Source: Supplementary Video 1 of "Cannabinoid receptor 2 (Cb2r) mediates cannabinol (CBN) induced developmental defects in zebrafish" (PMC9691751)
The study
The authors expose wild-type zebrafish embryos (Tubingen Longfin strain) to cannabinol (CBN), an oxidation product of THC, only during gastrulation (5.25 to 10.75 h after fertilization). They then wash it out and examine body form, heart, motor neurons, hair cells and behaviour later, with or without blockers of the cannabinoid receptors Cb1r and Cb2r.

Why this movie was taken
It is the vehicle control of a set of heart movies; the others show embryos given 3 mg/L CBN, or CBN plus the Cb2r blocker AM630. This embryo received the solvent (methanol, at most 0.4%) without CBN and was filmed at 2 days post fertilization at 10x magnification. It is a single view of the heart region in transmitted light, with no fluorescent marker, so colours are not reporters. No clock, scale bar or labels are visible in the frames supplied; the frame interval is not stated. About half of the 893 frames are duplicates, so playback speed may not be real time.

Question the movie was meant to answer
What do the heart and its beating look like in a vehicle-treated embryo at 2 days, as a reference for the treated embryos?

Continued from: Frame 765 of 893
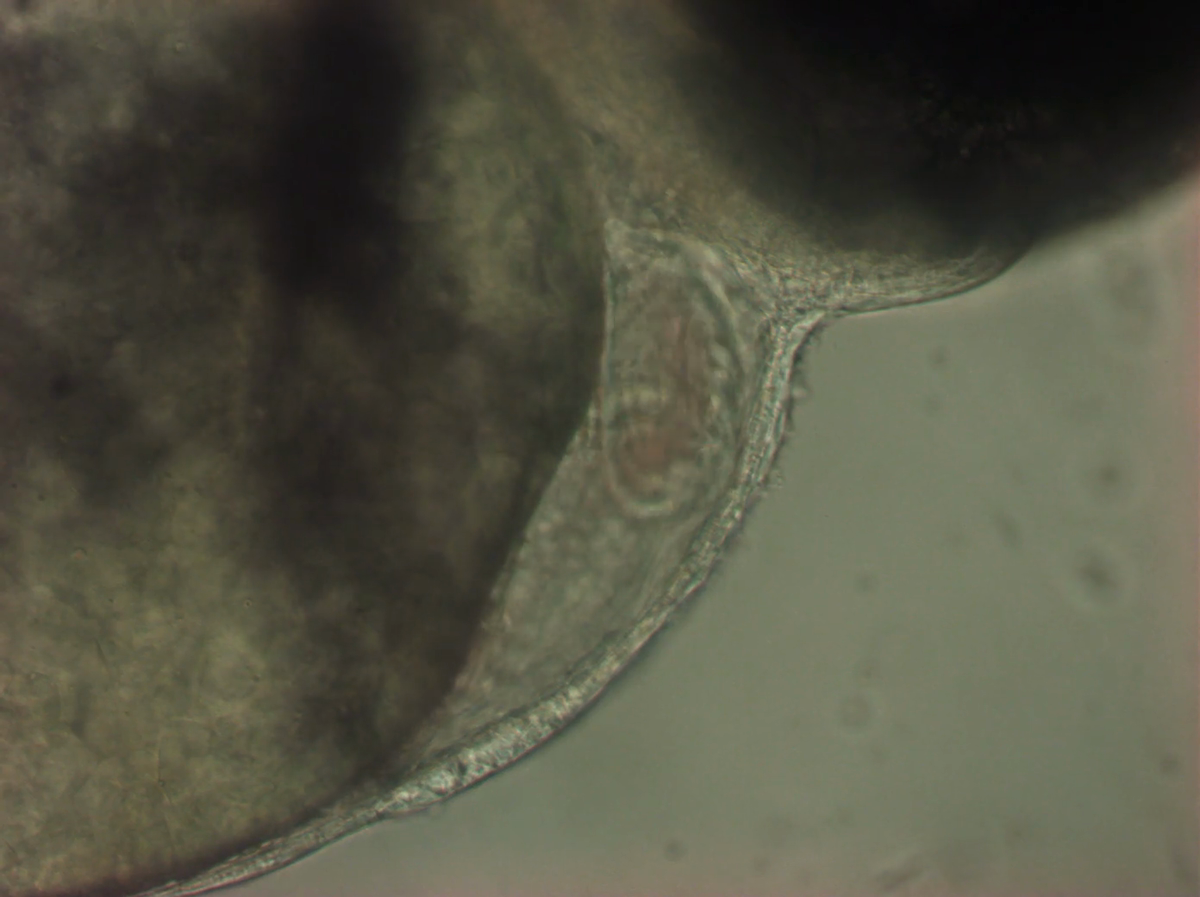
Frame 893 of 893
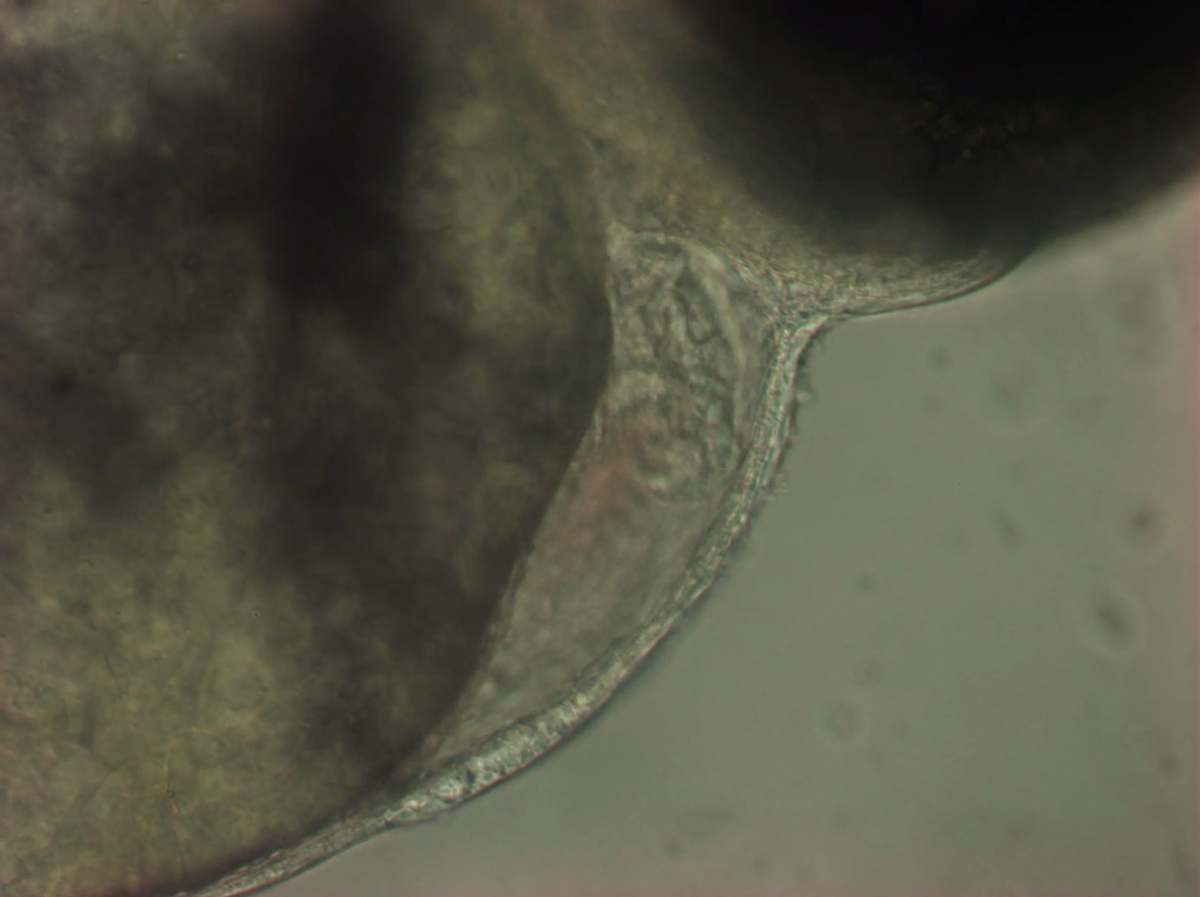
The heart ends the movie still evenly paced: the atrium is loaded and probably starting its squeeze, with blood gathered beside a pale ventricle. Nearly eight beats of about 16.4 frames fit this interval, seven complete ones and most of another, supporting the earlier estimate.

In the last full cycle, blood crosses from the atrium into the ventricle within about four frames, and the ventricle empties in about four more, clearing last on the body-wall side. Its rounded end keeps drawing headward after the lumen is pale, then slides back toward the inflow before blood enters. Relaxing muscle and elastic recoil probably begin that return, and atrial pull may add to it. Meanwhile the atrium refills from the venous end, without clear backflow.

This embryo therefore offers a reference of coordinated one-to-one beating, thorough emptying and a narrow pericardium. Without true timing or an untreated control, neither heart rate nor a subtle solvent effect can be judged.

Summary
The embryonic heart works as two pumps in series. Venous blood collects in the atrium along the yolk. The atrium then squeezes it through the canal region into the ventricle, which ejects it toward the outflow tract. Haemoglobin in the blood cells traces each transfer.

Frames 1–17 cover about one beat: the ventricle is tinted at frame 1, pale by frame 9, and full again at frame 17. Frames 381–411 repeat the sequence: atrial loading, a squeeze at 385, ventricular filling by 389 and again by 405, and near-complete emptying at 411. Averaged over all beats, both the refilling and the clearing of the atrium advance from the venous end toward the canal, as expected from venous return followed by a contraction wave.

The ventricle fills 53 times between frames 14 and 880, with no beat missing, at a mean spacing of 16.65 frames. The spacing shortens slightly, from about 17 frames early to 16.3–16.4 late. One beat near frame 87 lasts about 20 frames, probably a recording stutter. The heart ends at frame 893 with blood gathered in the atrium and the ventricle pale. Pacemaker firing, calcium-driven shortening and canal delay probably underlie this order, but are not directly visible.

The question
The movie answers partly. In this vehicle-treated embryo the two-chambered heart fits in a narrow pericardial space without obvious fluid swelling (frames 1, 411, 893); the companion CBN embryo, by contrast, has a widely swollen pericardium and a thin, stretched heart. Each atrial emptying fills the ventricle once, and the ventricle then clears most of its visible blood, staying pale for about 60% of the beat.

Form, pumping order and regularity are therefore clear. Heart rate is not, because true timing is unknown and duplicates coarsen phase. Stroke volume, valve closure and slight backflow are unresolved; some regurgitation through the canal is reported at this age (PMC3751826). Atrial borders are indistinct and chamber identity rests on position and filling order. One embryo cannot define normal variation or exclude a solvent effect.

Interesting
1. The ventricle seems to depend on atrial contraction for most filling: it stays pale while blood waits beside it, then fills within a few frames (385–389, 401–405). Moderately confident, since overlapping chambers could mislead. High-speed imaging of labelled heart muscle and blood cells, with atrial contraction selectively silenced, would test it.

2. The atrium starts refilling at its venous end while the ventricle is still full, before it shortens much, and continues as the ventricle draws headward (405–411). Atrial relaxation and venous pressure are therefore enough to begin it; shared pericardial volume may let ejection assist later. The timing is fairly sure, the coupling speculative. Volumetric imaging with pericardial pressure measured or the pericardium opened could separate them.

3. The beat shortens by about 4% over the movie. Warming under the lamp is possible, since zebrafish embryo hearts speed up steeply with temperature (PMC2291041), as is recovery from handling. Uneven camera timing is equally possible: the companion CBN plus AM630 movie also starts with longer beats. Logged frame times and stage temperature would decide.

4. The yolk and pericardial wall shift gradually while the head moves only about a quarter as far, with a separate jump near frame 381 that coincides with lost focus. Settling or rolling of the embryo is most likely; firmly mounted embryos would show whether the drift biases chamber-size measurements.

